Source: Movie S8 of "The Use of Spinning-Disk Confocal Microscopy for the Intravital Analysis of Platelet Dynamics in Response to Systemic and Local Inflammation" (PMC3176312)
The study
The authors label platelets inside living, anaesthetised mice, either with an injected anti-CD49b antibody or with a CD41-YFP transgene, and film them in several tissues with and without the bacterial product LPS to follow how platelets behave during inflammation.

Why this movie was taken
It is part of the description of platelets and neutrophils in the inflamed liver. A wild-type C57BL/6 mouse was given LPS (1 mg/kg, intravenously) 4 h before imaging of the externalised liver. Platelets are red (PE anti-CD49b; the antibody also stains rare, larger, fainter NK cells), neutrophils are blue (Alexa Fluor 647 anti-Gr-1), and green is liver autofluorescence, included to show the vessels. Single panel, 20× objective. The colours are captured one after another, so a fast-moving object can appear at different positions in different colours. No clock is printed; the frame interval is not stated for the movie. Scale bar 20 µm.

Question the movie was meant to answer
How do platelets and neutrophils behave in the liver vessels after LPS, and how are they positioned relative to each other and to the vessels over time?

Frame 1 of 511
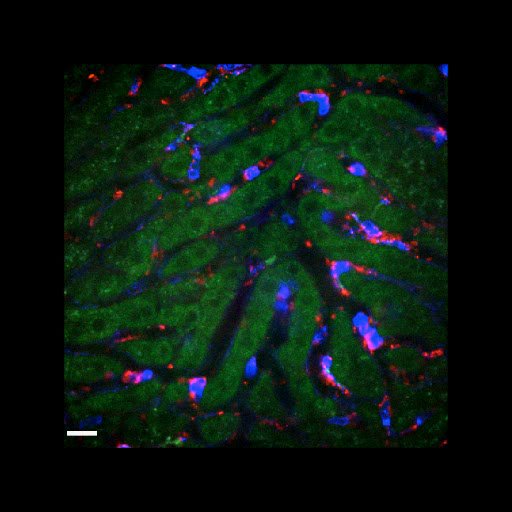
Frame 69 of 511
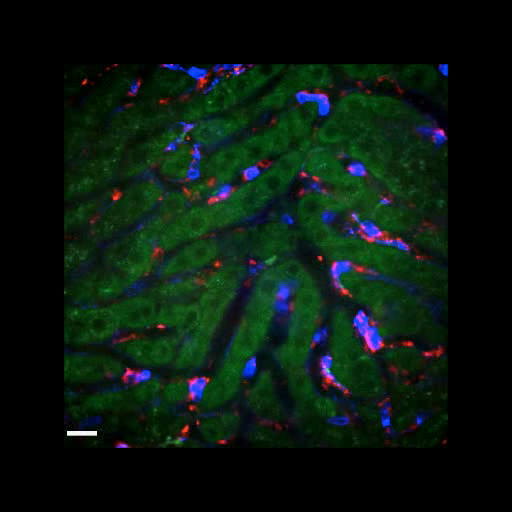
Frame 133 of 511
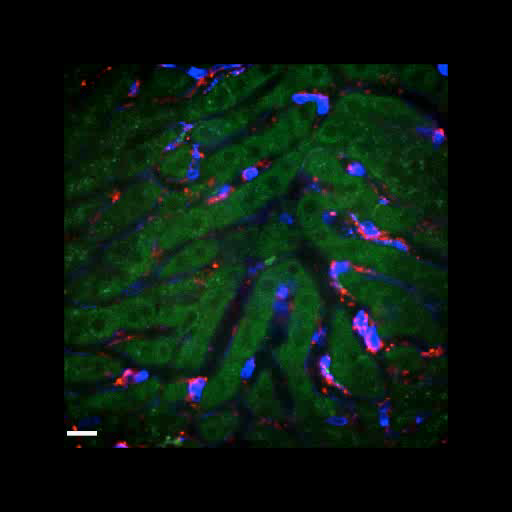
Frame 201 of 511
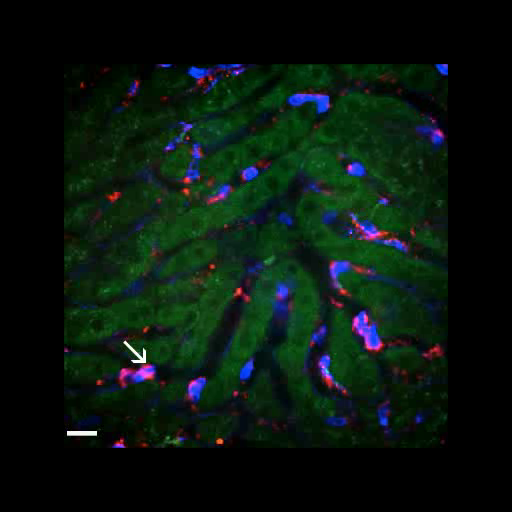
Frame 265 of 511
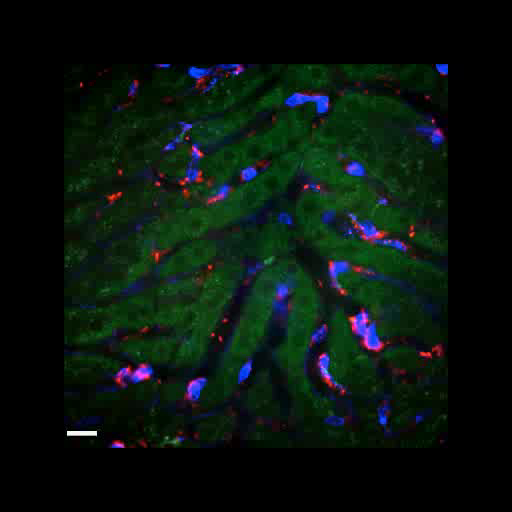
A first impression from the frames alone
A passing neutrophil may take platelets from a resident neutrophil and leave it reshaped. Seen: through frame 145 the wedge-shaped cell has a broad upstream face capped by platelets, with platelet signal reaching toward the side branch. At frame 160 the platelet-coated newcomer overlaps it. By 174-201 the newcomer is on the side-branch neutrophil, the signal toward the side branch is mostly gone, the wedge cell's cap is thinner, and its upstream face is beginning to taper; by 275 it is a spindle along the channel. Inference: the contact may strip or hand over platelets, or deform the resident. The notes describe the touch and the later cap loss but do not link them. Platelet transfer between intravascular neutrophils could spread or clear platelet coats. Gradual loss by flow is the main alternative.

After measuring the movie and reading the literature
Stuck neutrophil loses platelets as another brushes past
In one encounter in an inflamed mouse liver, a stuck neutrophil lost a trailing wisp of platelets and a fifth to a third of its platelet cap within about five seconds of a platelet-coated neutrophil passing over it; whether the contact caused the loss is untested, no gain by the passing cell was seen, and the stuck cell's shape did not change at that moment.

What cannot be settled comes first. This is one encounter; cause and platelet transfer need repeat contacts, two platelet colours and simultaneous cameras, none available here. The one further arrival at the same cell gave no immediate loss, and four other movies offered no comparable passing contact.

After LPS, neutrophils lodge in liver sinusoids and collect platelets. Here a platelet-coated neutrophil sweeps down a straight sinusoid, meets a wedge-shaped neutrophil stuck at a branch, and ends on a third neutrophil along the side branch. The first reader asked whether the encounter takes platelets from the wedge cell or reshapes it.

The loss is seen. There is one new exposure per six frames, 2.3 s apart by Figure S6, and contact occupies one exposure. The wisp pointing into the side branch averaged 31 units before, 15 in the next exposure and 13 afterwards. The cap averaged 93 before, then 73 and 64. The lower half of the cell changed under 2%. The deepest sustained falls of the whole movie in both regions lie at or within three exposures after contact, and one of 39 other platelet tiles fell as much as the cap at contact. Drift, neutrophil brightness and the published panels argue against an imaging artefact.

The step is not perfectly clean. The cap had slipped from 104 to 86 over the two exposures before contact, the wisp had thinned earlier in the movie, the single jump is only 1.6 (cap) and 2.6 (wisp) standard deviations, and slow loss continued afterwards.

Transfer has no support. The newcomer carried about 40,500 units in transit and 38,000-43,000 afterwards, while the wedge cell lost 6,500-9,600. Saturation and depth prevent a closed balance.

Reshaping at contact is not supported. Elongation was under way (aspect ratio 1.41 to 1.51), read 1.48, 1.48 and 1.47 just after contact, and rose only later.

Shedding by collision or local flow is the best inference. Ordinary sloughing by coincidence remains possible, since platelet tails elsewhere wax and wane and the authors describe sloughing. Plugging of the side branch has mixed evidence: platelet transients fell in two regions but rose in two others.

The paper pictures the event in Figure S6 but comments only on the circulating aggregate. Six searches of titles and abstracts found no report of such stripping. What remains new is one well-timed instance of a known kind of platelet loss.

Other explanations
(1) Coincident ordinary sloughing, about 25%. FOR: the paper says aggregates constantly expand and slough (Fig 2E); an S7 platelet tail ranges from 1,333 to 10,249 units with no contact; the pre-contact decline. AGAINST: timing, and two adjacent regions falling together. (2) Newcomer partly plugs the side branch and changes flow, about 12% as main cause, plausible for the later slow loss. FOR: transient platelet signals fell from 28% to 14% of exposures in the mid side branch and 52% to 14% in the downstream channel. AGAINST: they ROSE from 40% to 57% in the straight sinusoid and from 28% to 38% in the side branch beyond the third cell, which a plug would not predict. (3) Transfer to the newcomer as the main fate, about 8%. Newcomer signal 40.5k in transit; 33.2k-42.8k at contact depending on how the wedge is subtracted; then 43.4k, 38.1k, 39.9k, 41.6k, 39.0k. The wedge cell lost 6.5k, then 9.6k. No gain resolved; saturation and depth leave an error near the expected gain. (4) Drift, defocus, bleaching or codec, <5%: registration, blue signal, control tiles and Figure S6 argue against.

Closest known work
PMC3176312 (source, opened): nearest; same event in Fig S6 and platelets tearing off an adherent neutrophil in Fig 2E/Movie S7. Left as new: only the coincidence of loss with a passing neutrophil, in one encounter. PMC4859536 (opened, keyword passages only): wall-bound platelets capture leukocytes; passages returned contained nothing on removal or exchange. PMC10443630 (opened, keyword passages only): neutrophils on platelet thrombi under flow; passages returned contained no handover. PMC5116072 (abstract only, not opened): neutrophil vesicles pass to platelets, not platelets between neutrophils. PMC10144907 (abstract only, not opened): injected particles divert neutrophil-platelet aggregates. Six title/abstract searches returned no report of platelets stripped or exchanged by contact between neutrophils; full texts were not searched.

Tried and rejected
Misplaced crop in a check, discarded. Newcomer sum in a check was contaminated by the drawn white arrow, which vanishes at f227 and fakes a loss; repeated with white masked. A strand anchored to a wall platelet, suspected in Figure S6, was not established: a wall spot exists before and after. The arrival search also detects the overlay arrow in S8. S7 tail thinning after a newcomer parked nearby was rejected as a repeat: no contact, and the tail fluctuates anyway. The S7 newcomer box in a check was wrong and is not used. Second S8 arrival (f401), cap: 48.5, 44.5, 43.8, 45.1, 47.1, 49.6 before; 47.7, 46.8, 41.7, 36.9, 34.0, 31.2, 36.5 after: a later drift, not a step.

